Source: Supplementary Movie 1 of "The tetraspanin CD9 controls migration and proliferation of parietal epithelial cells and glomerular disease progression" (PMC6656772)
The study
The authors study parietal epithelial cells (PECs), which line the capsule around the kidney's filtering unit, the glomerulus, and ask what the membrane protein CD9 does in them in glomerular disease, using mice, human biopsies and cultured cells.

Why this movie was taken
It is one of six gap assays comparing Cd9 shRNA and scramble shRNA PECs, each unstimulated or given HB-EGF or PDGF-BB. This one is Cd9 shRNA, basal condition: a cultured PEC line transduced with lentivirus carrying shRNA against mouse Cd9, in 1% serum with no added growth factor. Cells were grown to confluence in a two-well ibidi insert; removing it left a cell-free gap of about 500 µm between two cell sheets. Single panel, transmitted light, no fluorescent marker. The movie is stated to cover 24 h; images every 30 min (the methods say for 12 h, but 49 frames fit 24 h). No printed clock or scale bar. Identified from caption and file order; nothing in the frames confirms the treatment.

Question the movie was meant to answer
How do Cd9 shRNA PECs behave at the edges of a cell-free gap over time without added growth factor, and does the cell-free area change?

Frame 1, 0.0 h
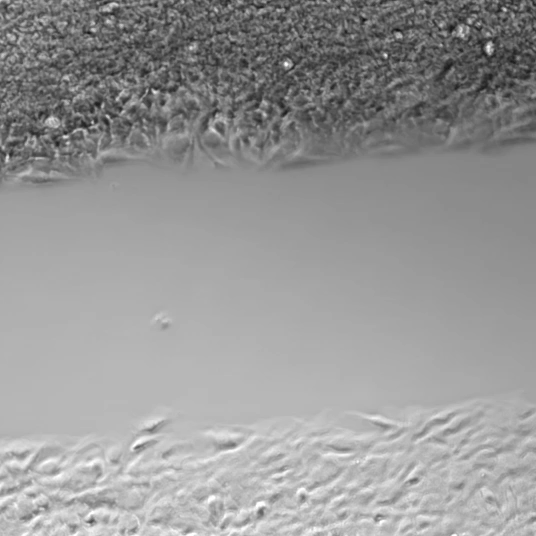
Parietal epithelial cells normally form a flat, quiet, single-layered lining on the inner face of Bowman's capsule. In glomerular disease they can become activated, proliferate and migrate onto the capillary tuft, where they contribute to crescents and scarring. CD9 is a tetraspanin, a membrane protein that in other cells organises integrins and growth-factor receptors and binds the precursor of HB-EGF, so its loss could alter both adhesion and the response to migratory cues. This assay frees one flank of each cell sheet from neighbours and asks whether cells depleted of CD9 will move into the space with only 1% serum to drive them.

At the start, two confluent sheets face an almost empty gap. Because a removable insert shaped the edges, the border cells were probably not torn as in a scratch wound. Many border cells lie flattened and elongated along the margin, and a few on each side have thin edges or tapered ends reaching slightly outward, but no cell has clearly left its sheet. One sheet looks more tightly packed, though uneven transmitted-light contrast exaggerates the difference. The small refractile body in the gap may be a loose cell or debris. A single frame cannot show migration, and the knockdown itself is not visible.

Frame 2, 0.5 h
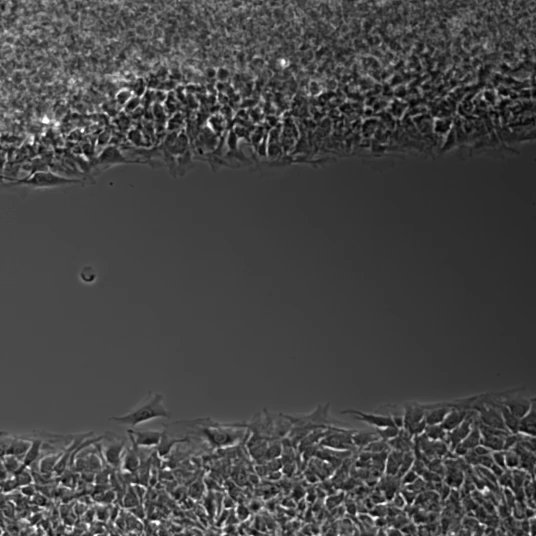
The border cells are beginning to polarise toward the free space, but neither sheet has measurably advanced and the gap is about as wide as before. Focus and contrast changed sharply between these frames, so many of the thin, ruffled edges now visible along both margins may have been present already. The best candidate for real movement is one cell at the lower margin: it now lies slightly farther into the gap, with a broad, fan-like edge facing the open space, a tapered process alongside the sheet, and little visible contact with the cells behind it.

Such a fan is probably a lamellipodium, built by Rac- and Arp2/3-driven actin assembly where neighbour contact is missing. Behind the border, the cells remain closely packed. If the refractile body in the gap is the same one as before, it has been carried far too quickly for crawling, so it is probably unattached.

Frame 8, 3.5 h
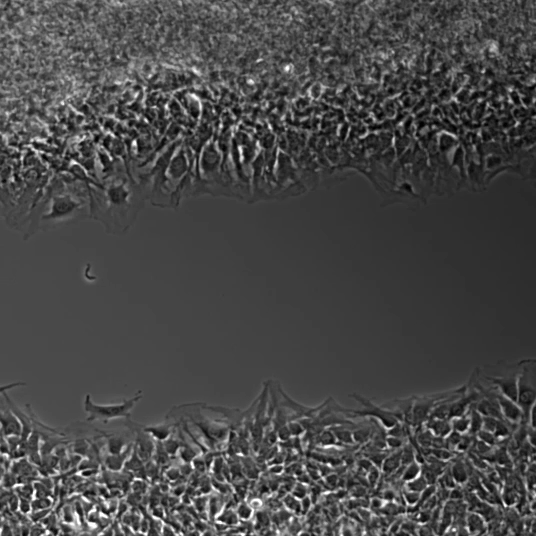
Both sheets have begun to invade the gap, so these Cd9 shRNA cells can polarise and advance without added growth factor; whether they do so more slowly than controls cannot be judged here. The packed sheet advances steadily along most of its border. Two leading cells that lay flattened along its edge spread broad, thin lamellae into the gap, and cells several rows behind stretch in the same direction. Followers are therefore probably pulled through junctions or moving actively, with little contribution from division over three hours.

The opposite sheet advances less evenly. By about 2 h a pointed group protrudes and then persists, with concave edges between neighbouring tips, suggesting contractile actin under tension between adhesions. The detached cell keeps reshaping its protrusions and drifts along the margin with little net inward progress, so it lacks the sheets' persistent direction.

The refractile body has stayed put while changing shape, so it is now lodged or weakly attached rather than floating.

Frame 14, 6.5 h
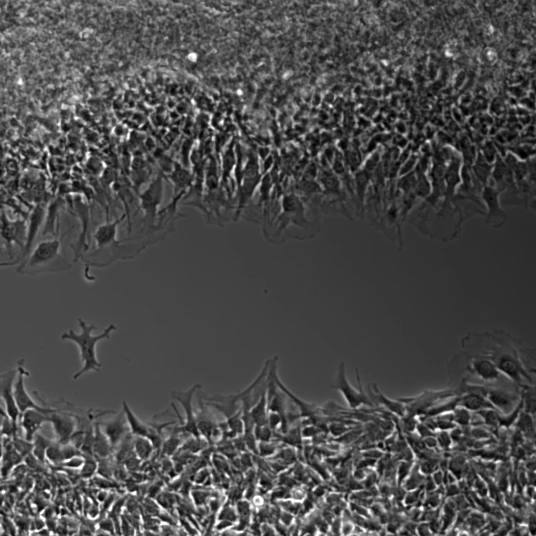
The two sheets are now closing the gap by real cell translocation, not only by spreading their edges. In the packed sheet, the nuclei of the two leading cells move forward along with their lamellae. This fits a cycle of actin-driven protrusion, new adhesion and myosin-driven pulling of the cell body. Their shared thin front now nearly reaches the lodged refractile body, and cells behind keep stretching toward the gap, so the advance stays collective.

The opposite sheet advances mostly at separate points: its pointed group extends slowly, new tapered cells appear, and the bays between them barely move. From about 4 h, two large flat cells at one end spread a broad lamella, and their nuclei follow it out of the sheet by 5.5–6.5 h.

The detached cell, which had drifted along the margin, now makes real inward progress. It compacts near 5 h, shifts clearly into the gap, then re-spreads into a branched form, probably by releasing old adhesions. Depleted cells can therefore also crawl without neighbours, though its competing protrusions suggest weak polarity.

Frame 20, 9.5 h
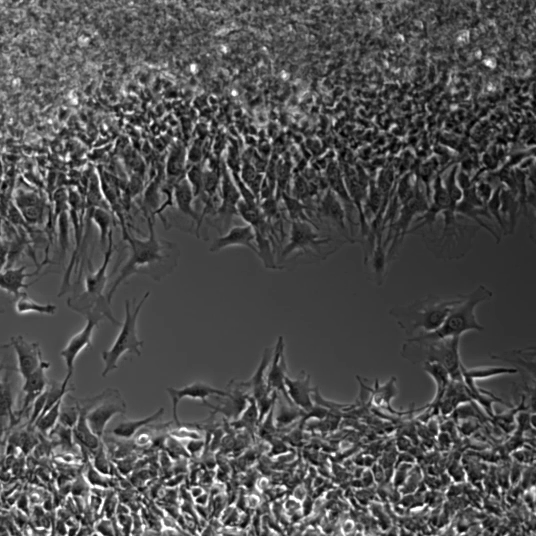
The gap is closing faster at a few points than along its whole front, and the sheets now appear to touch. After about 7.5 h, one cell from the less packed sheet extends a process into the gap and pulls its body forward. By 9.0–9.5 h it is a spindle, its front meeting a lamella from the opposite sheet and its thin tail still trailing to its own. This suggests front protrusion outpaces rear release. Overlap and a true junction look alike here.

The two large flat cells compact, branch and crawl well out, with others strung behind them. The packed sheet's broad lamellae give way in places to elongated leaders, so its advance becomes less sheet-like, while the rows behind still stretch forward. The detached cell repeatedly reorients, moving mainly along the gap, which supports weak polarity.

One border cell retracts, rounds up near 8.5 h and re-spreads. This could be mitosis, but two daughters are not clearly resolved, and migration explains most of the closure.

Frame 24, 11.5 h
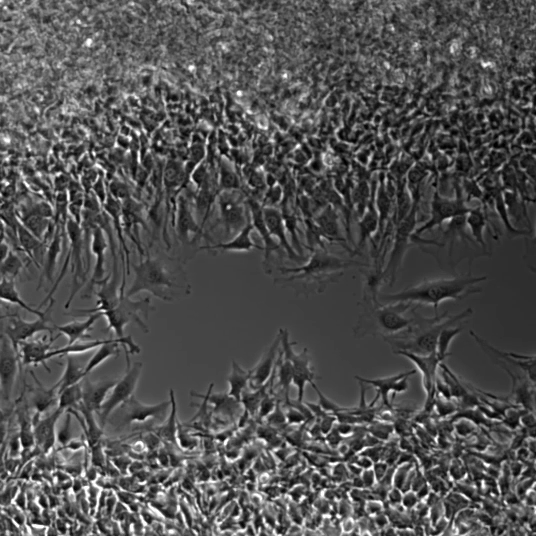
The cells are now bridging the gap at both ends, while its centre closes slowly. The spindle cell that joined the two sheets lets go of its own side by 10.0 h: its tail releases, its body shortens toward the opposite lamella, and by 10.5 h it has spread a broad edge there. Rear release was therefore delayed rather than blocked, probably until myosin tension overcame its last adhesions.

A free cell beside it narrows to a compact rod by 10.5 h and then re-spreads near other cells. By 11.5 h, cells from both sides overlap in a loose mesh with open holes, so contact does not yet mean a sealed layer. At the other end, the two large flat cells separate; one lies along the gap, while the other's lamella reaches a leader from the packed sheet.

The pointed group barely advances, although a leader opposite spreads a wider lamella. Closure still depends on a few motile cells.

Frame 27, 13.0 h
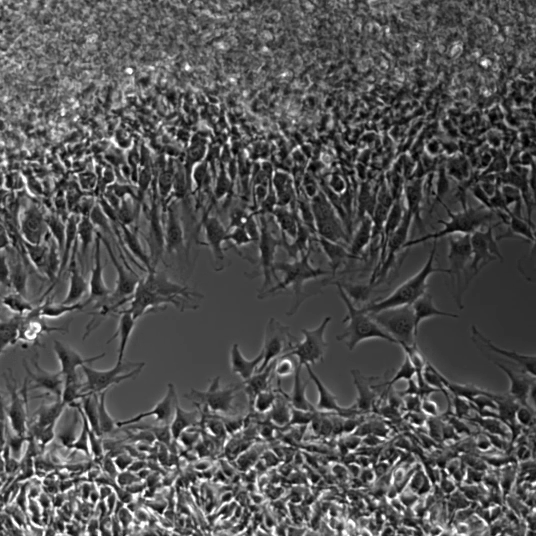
The bridge next to the spindle cell's landing site is loosening while the other holds, so first contact does not commit these cells to a stable junction. In the loose mesh, a long strand still spans two cells at 12.5 h, but by 13.0 h it has gone and the holes have merged into a wider opening. The cells are probably pulling on weak contacts faster than they can mature, though a loss of adhesion specific to CD9 depletion cannot be inferred here.

At the other bridge, the large flat cell that lay along the gap turns across it and meets the packed sheet, while its neighbours gather into a compact cluster.

The pointed group no longer stalls: its cell bodies move forward and separate, one trailing a thin tail, so only a narrow strait remains opposite the leading cells of the packed sheet. One cell in this group has rounded up, and a bright two-lobed body appears in the loosened mesh. Either could be dividing, but detachment or blebbing death remains possible.

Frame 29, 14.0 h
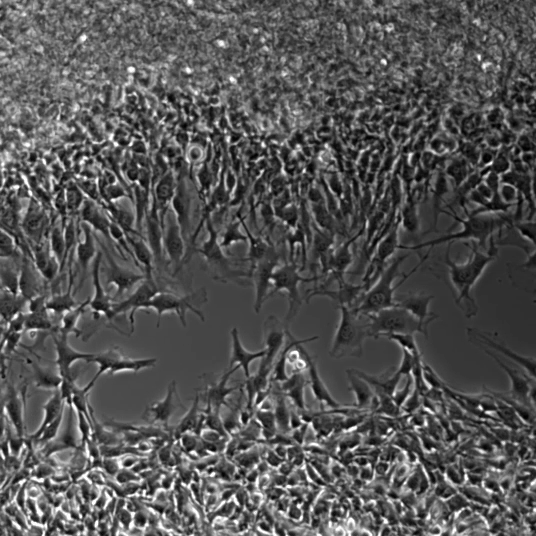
The cells are still renegotiating their contacts, yet the free area falls by about a sixth within the hour, most of it in the central strait. In the loosened mesh, a narrow cell that reached across at 13.0 h loses its upper link and by 14.0 h appears to have joined the opposite side, while other cells close up into a denser bridge beside it. At the other bridge, the large flat cells settle against the packed sheet, but only a thin chain ties them to their former one. A lone cell beyond them crawls farther into the remaining pocket.

In the central strait, leading cell bodies catch up with lamellae that barely advance. The cell with the thin tail has lost it by 14.0 h, another delayed rear release.

The two-lobed body in the mesh becomes ragged and then spreads among its neighbours, which leans toward division, but a small refractile body stays behind, so partial blebbing or death is not excluded. Several other cells round up briefly, and one in the pointed group becomes lobed, so some proliferation is likely, but daughters remain unresolved.

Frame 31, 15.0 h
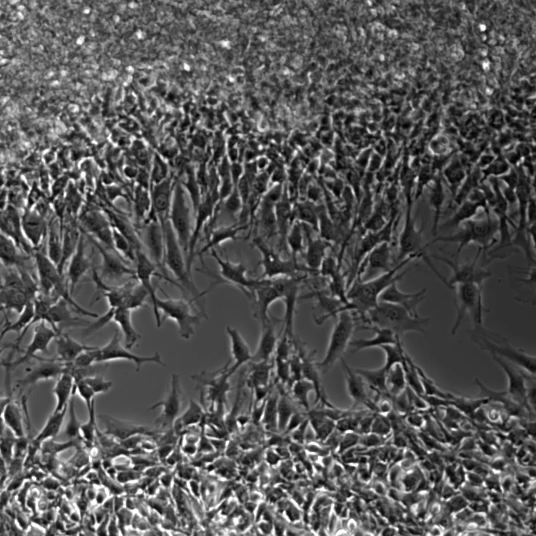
The sheets have now met in the centre, so the remaining cell-free space is being split into separate pockets. A leading cell of the packed sheet sends a slender process across the strait at 14.5 h, reaching the pointed group. By 15.0 h a second link lies beside it, with a small opening between them. Protrusions are meeting before the cell bodies do, and whether junctions have formed is still unclear.

This forward pull is probably straining the front: leaders turn sideways and small openings appear behind them in the packed sheet. A broad leader beside the strait draws in its lamella and becomes a spindle pointing at the opposite sheet, while the lone cell in the end pocket elongates farther into it. The smooth flat margin opposite hardly moves, so closure stays uneven.

The bright lobed cell in the pointed group dims by 14.5 h and merges into its neighbours by 15.0 h. That fits re-spreading after mitosis, though distinct daughters cannot be identified.

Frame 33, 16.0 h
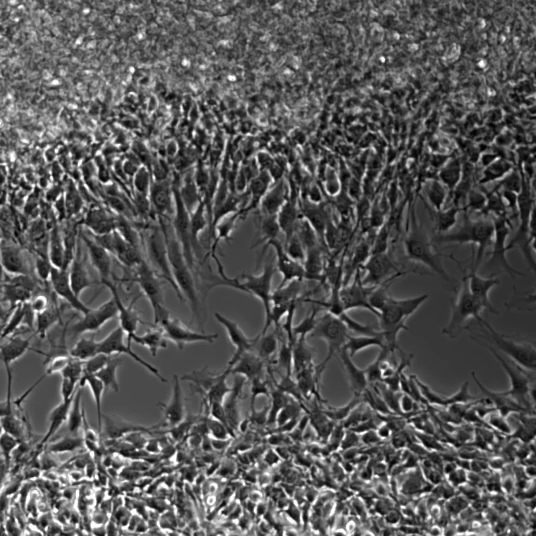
The central contact is maturing from thin processes into a bridge of cell bodies, so the two sheets now hold each other across the strait. The leader that had narrowed to a spindle on the packed sheet's side re-spreads by 15.5 h into a broad, branched form that touches a cell of the less packed side, adding a second connection beside the first.

Forward movement at the bridge probably exceeds what nearby followers can fill. One leader shifts toward it and leaves a long, thin tail, while the opening behind it in the packed sheet widens substantially. Some free area is therefore being redistributed rather than removed: the total falls only slightly in this hour. In the loose mesh, packed-sheet cells join the network, but a neighbour compacts with a drawn-out process and the adjacent hole grows.

At the other end, the lone cell appears to meet a process from the opposite sheet, beginning to divide that pocket, though overlap remains possible. A long leader beside the mesh swings and thins its process with little body advance, and the smooth margin below it stays nearly still. Newly rounded, bright cells could be dividing, but no daughters are resolved.

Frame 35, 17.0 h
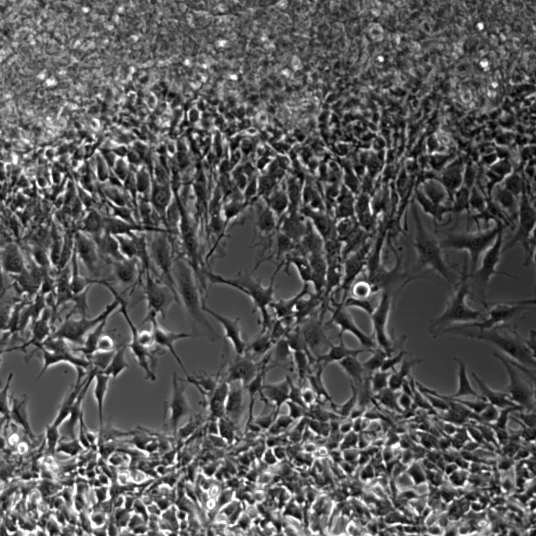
The cells are now subdividing the remaining space more than sweeping across it. Beside the long leader in the mesh, whose swinging process shortens, a neighbouring cell turns its front from along the gap to across it and reaches the pointed group with a thin process by 17.0 h, cutting off part of that pocket. Behind the central bridge, the long tail no longer joins its two cells by 16.5 h; the leader then extends a process to a broad neighbour, probably exchanging one contact for another. At the far end, the lone cell, its neighbours and the opposite sheet form a thicker chain.

These gains are offset in the mesh, where long strands disappear and the outer opening widens, again suggesting tension exceeds weak adhesion.

Several cells round up sharply. At the mesh's lower edge, one is followed by two adjacent round bodies, a good candidate for division, though blebbing remains possible. Near the central bridge, two bright bodies joined end to end at 16.5 h give way to a dark, elongated cell, while a cell a little farther in rounds up. This would fit division and re-spreading beside a newly rounding neighbour, but lineage cannot be traced.

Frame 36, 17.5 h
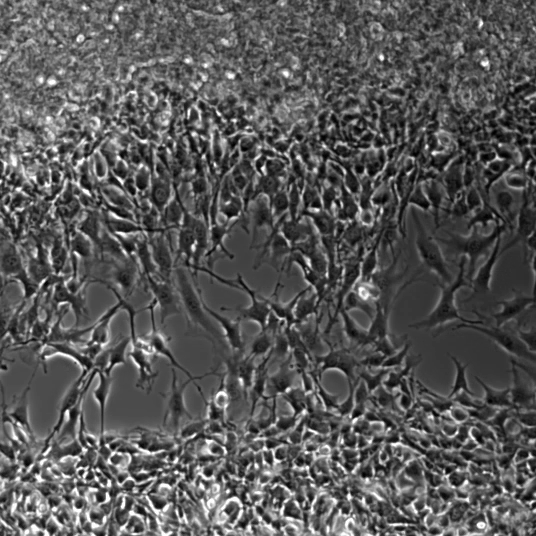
Proliferation now probably accompanies the migration. The two adjacent round bodies at the mesh's lower edge are replaced by two elongated cells lying side by side, which favours division and re-spreading over blebbing death, although 30-minute sampling cannot prove their lineage. Of the two rounded cells in the mesh, one appears to flatten and the other becomes a ragged, bright patch between neighbours. The round cell by the central bridge turns lobed, so its fate stays open.

The gap continues to be partitioned. A broad packed-sheet cell spreads a flat lamella down to the pointed group, a firmer link than the thin process beside it, and other packed-sheet cells spread into the opening behind the central bridge and shrink it. The mesh cell that sent the thin process withdraws a sideways one and now hangs between a taut strand to the packed sheet and its thread to the pointed group, while new fine processes cross the outer openings. At the far end, the lone cell extends farther into its pocket. The smooth margin remains almost still.

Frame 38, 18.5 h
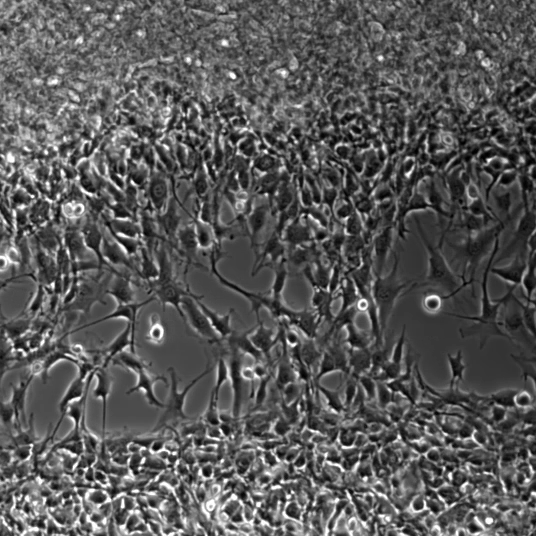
Rounding is now removing links from the front, so a few cells let go while the central bridge fills in. In the mesh, the cell hanging on the taut strand rounds up at 18.0 h as its thread to the pointed group parts, and by 18.5 h a round cell sits alone nearer the packed sheet with no strand or lower process. At the far end, a branched leader becomes a sphere beside thin, beaded remnants, probably retraction fibres, and the long chain below it has pulled back, so the pocket opens again. Mitotic rounding, which in other cells follows the breakdown of focal adhesions at mitotic entry [PMC9106588], and detachment both fit these cells.

Elsewhere division looks more likely: a rounded cell in the packed sheet at 18.0 h is replaced by two touching round bodies. The lobed body near the central bridge instead leaves one smaller, bright sphere. Death or detachment would fit, but so would a daughter still rounded after its sister has spread.

A hole within the pointed group narrows as its neighbours spread, but the smooth margin stays nearly still.

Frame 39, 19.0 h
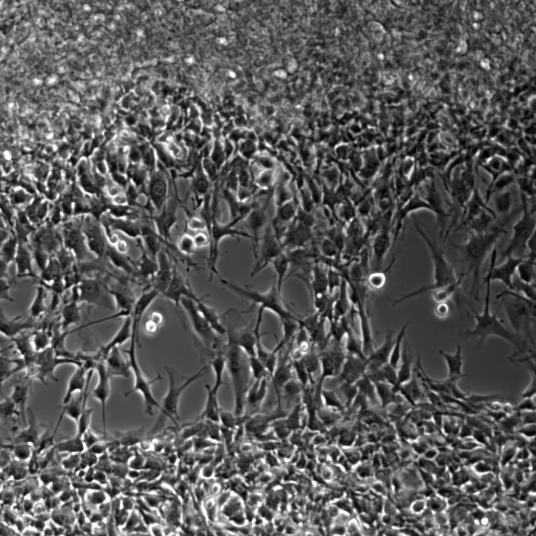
Division now looks like the best explanation for much of the rounding, and it temporarily opens space even as it adds cells. The isolated sphere in the mesh is replaced by two touching round bodies, which favours mitosis over the simple detachment I had left open. Within the packed sheet, a tight cluster of three round bodies and other paired ones appear; the three cannot be assigned to one division, and death or clustering remains possible. At the far end, the sphere is smaller and sits beside a second body near a leader's process, so its fate is unclear.

Beside the central bridge, a broad, flat cell is replaced by a round one, and the adjoining pocket widens where its lamella had been. Near the mesh, the long strand spanning the opening thins almost to breaking as its cell body draws toward the pointed group, probably under tension. Meanwhile a long process joins a mesh cell to the packed sheet, restoring a crossing. The smooth margin still barely advances.

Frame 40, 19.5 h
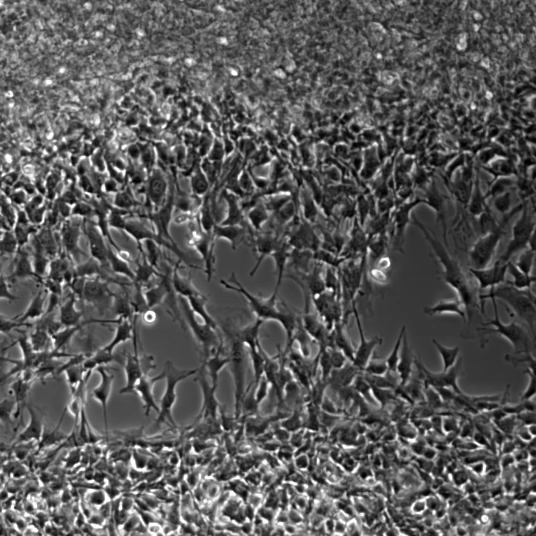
Division is now better supported at two sites, but the front is also losing a crossing. Beside the central bridge, the cell that rounded at 19.0 h is replaced by two touching, elongated bodies, as expected for cytokinesis. At the far end, the small sphere and its neighbour give way to a tapered, spread cell with a process reaching into the pocket. That favours re-spreading over death, perhaps after mitosis, though a second daughter is not resolved.

The strand stretched almost to breaking has parted: the cell on the pointed-group side now ends in a short forked tip, separated from the packed-sheet leader, so two openings merge. Tension probably overcame a weak contact.

The mesh doublet weakens my mitosis reading, because only one round body remains there; a lost or spread partner, or earlier blebbing, would fit. The packed-sheet trio has collapsed into ragged bright remnants beside a dark, tapered cell, so spreading and death both remain possible. The smooth margin is nearly unchanged.

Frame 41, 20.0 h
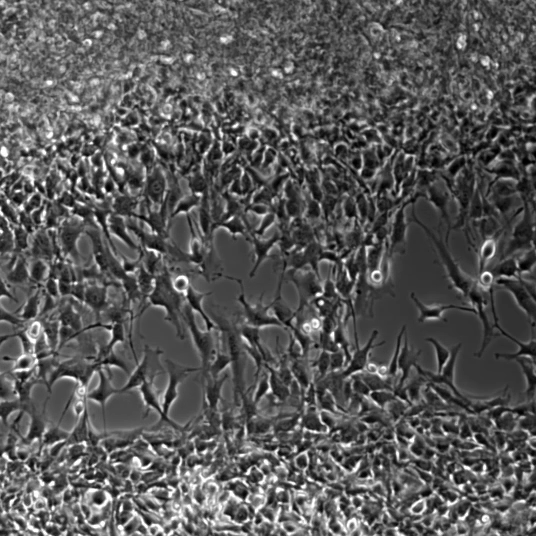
Some rounded cells appear to be re-spreading as others round up, so the front keeps turning over with no net closure: the large far pocket gains about as much free area as the inner openings lose. Beside the central bridge, the dividing pair is replaced by one round body below a dark, elongated cell. Asynchronous spreading of the daughters would explain this, but lineage is uncertain. The packed-sheet remnants give way to a tapered cell held by thin strands, making re-spreading likelier than death.

In the mesh, the single sphere is gone and a broad cell now spreads into that opening. A round cell nearby could be the same sphere displaced, or a neighbour newly rounded. Several new pairs of small, bright bodies fit division, though blebbing could look similar. At the far end, two spread cells round up, while the recently re-spread cell crawls into the pocket with a branched front and long tail.

The parted strand has re-extended as a thin, beaded process that reaches or nearly touches the packed-sheet lamella, so the break was brief. The smooth margin stays still.

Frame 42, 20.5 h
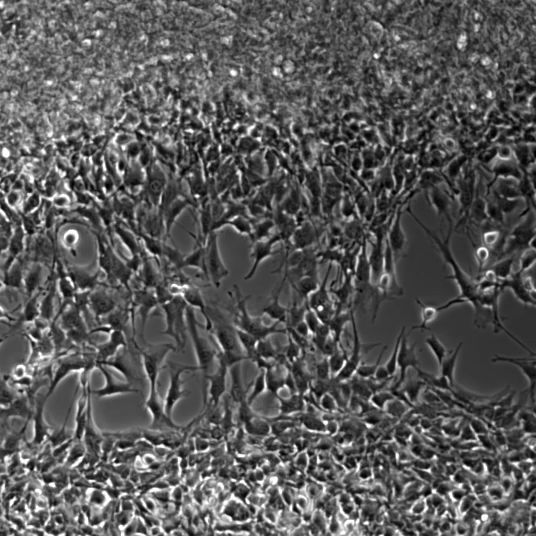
Rounding still opens holes as fast as re-spreading fills others. Within the packed sheet, a broad, flat cell beside a small hole gives way to a sphere in a much wider opening, as expected if mitotic rounding withdraws its spread area, though detachment is possible.

Division gains support elsewhere: the small bright pairs near the central bridge and along the less packed side are largely replaced by dark, spreading cells, which favours daughters over blebbing, without proving lineage. The mesh sphere becomes a compact two-lobed body, fitting cytokinesis or early re-spreading. At the far end, one rounded cell appears to give two bodies, while the crawling cell draws in its branched front and compacts, still tethered to the leader behind.

The beaded process has gone again, so its contact was at best transient; a packed-sheet cell now elongates toward that break. The mesh opening below narrows as cells spread, but the smooth margin remains still.

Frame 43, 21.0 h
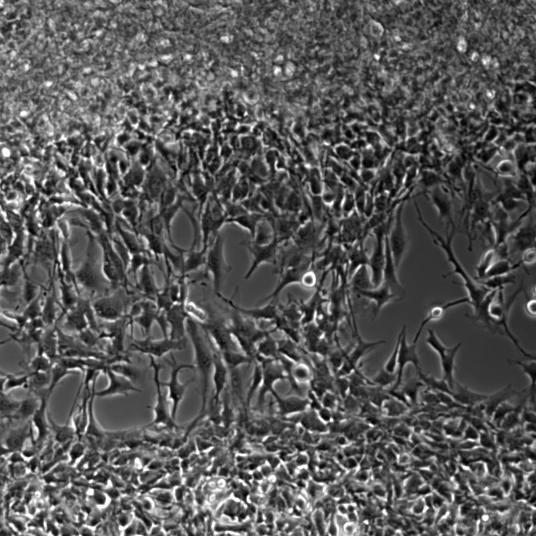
The cells are filling rounding holes about as fast as they make new ones, and two crossings now look close to renewed. In the packed sheet, the sphere in the wide opening is gone and a broad, dark cell occupies much of that space. This favours rounding followed by rapid re-spreading over simple loss, although a neighbour spreading in would look similar, and I cannot resolve two daughters. Other cells round up, including one near the central bridge beside a long, tapered cell.

At the far end, the compacted crawling cell stays tethered to the leader behind and sends a thin process that reaches or nearly reaches a tip from the opposite sheet, so a rounded body need not lose all its links. The beaded process is also back, approaching the packed-sheet cell that elongated toward the break. Such repeated probing probably precedes any stable adhesion.

Mesh cells thicken the strip above the lower opening, while the smooth margin remains still.

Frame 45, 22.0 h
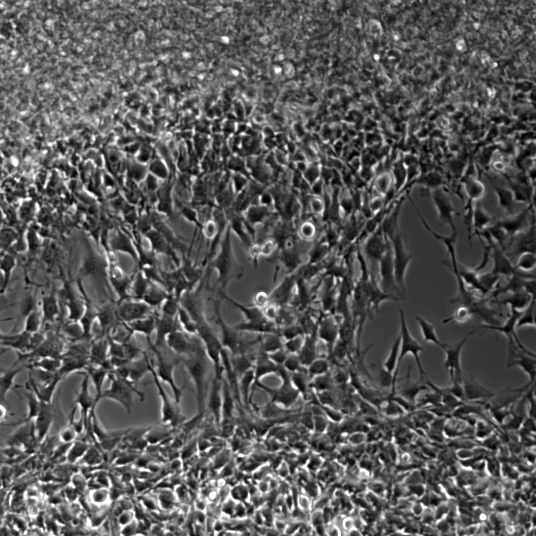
The cells keep cycling through rounding and re-spreading, which shrinks the inner openings but not the large pocket at the far end. Near the less packed side, a sphere becomes two touching bodies at 21.5 h, and by 22.0 h only flattened cells remain there. A large round cell deep in the upper part of the layer gives way to two adjacent dark cells. Both sequences favour division, though lineage remains unproven.

Beside the central bridge, spreading cells narrow the open space even as a branched cell is replaced by a bright lobed cluster, in which blebbing death remains possible. A rounded cell nearby hangs on several thin strands, probably retraction fibres that keep it anchored and could guide re-spreading.

At the far end, the compact crawling cell withdraws its crossing process and moves back toward its leader, so that contact never stabilised. The pocket's inner flank also loses a branched protrusion and becomes smoothly concave, probably under contractile tension. The smooth margin remains nearly still.

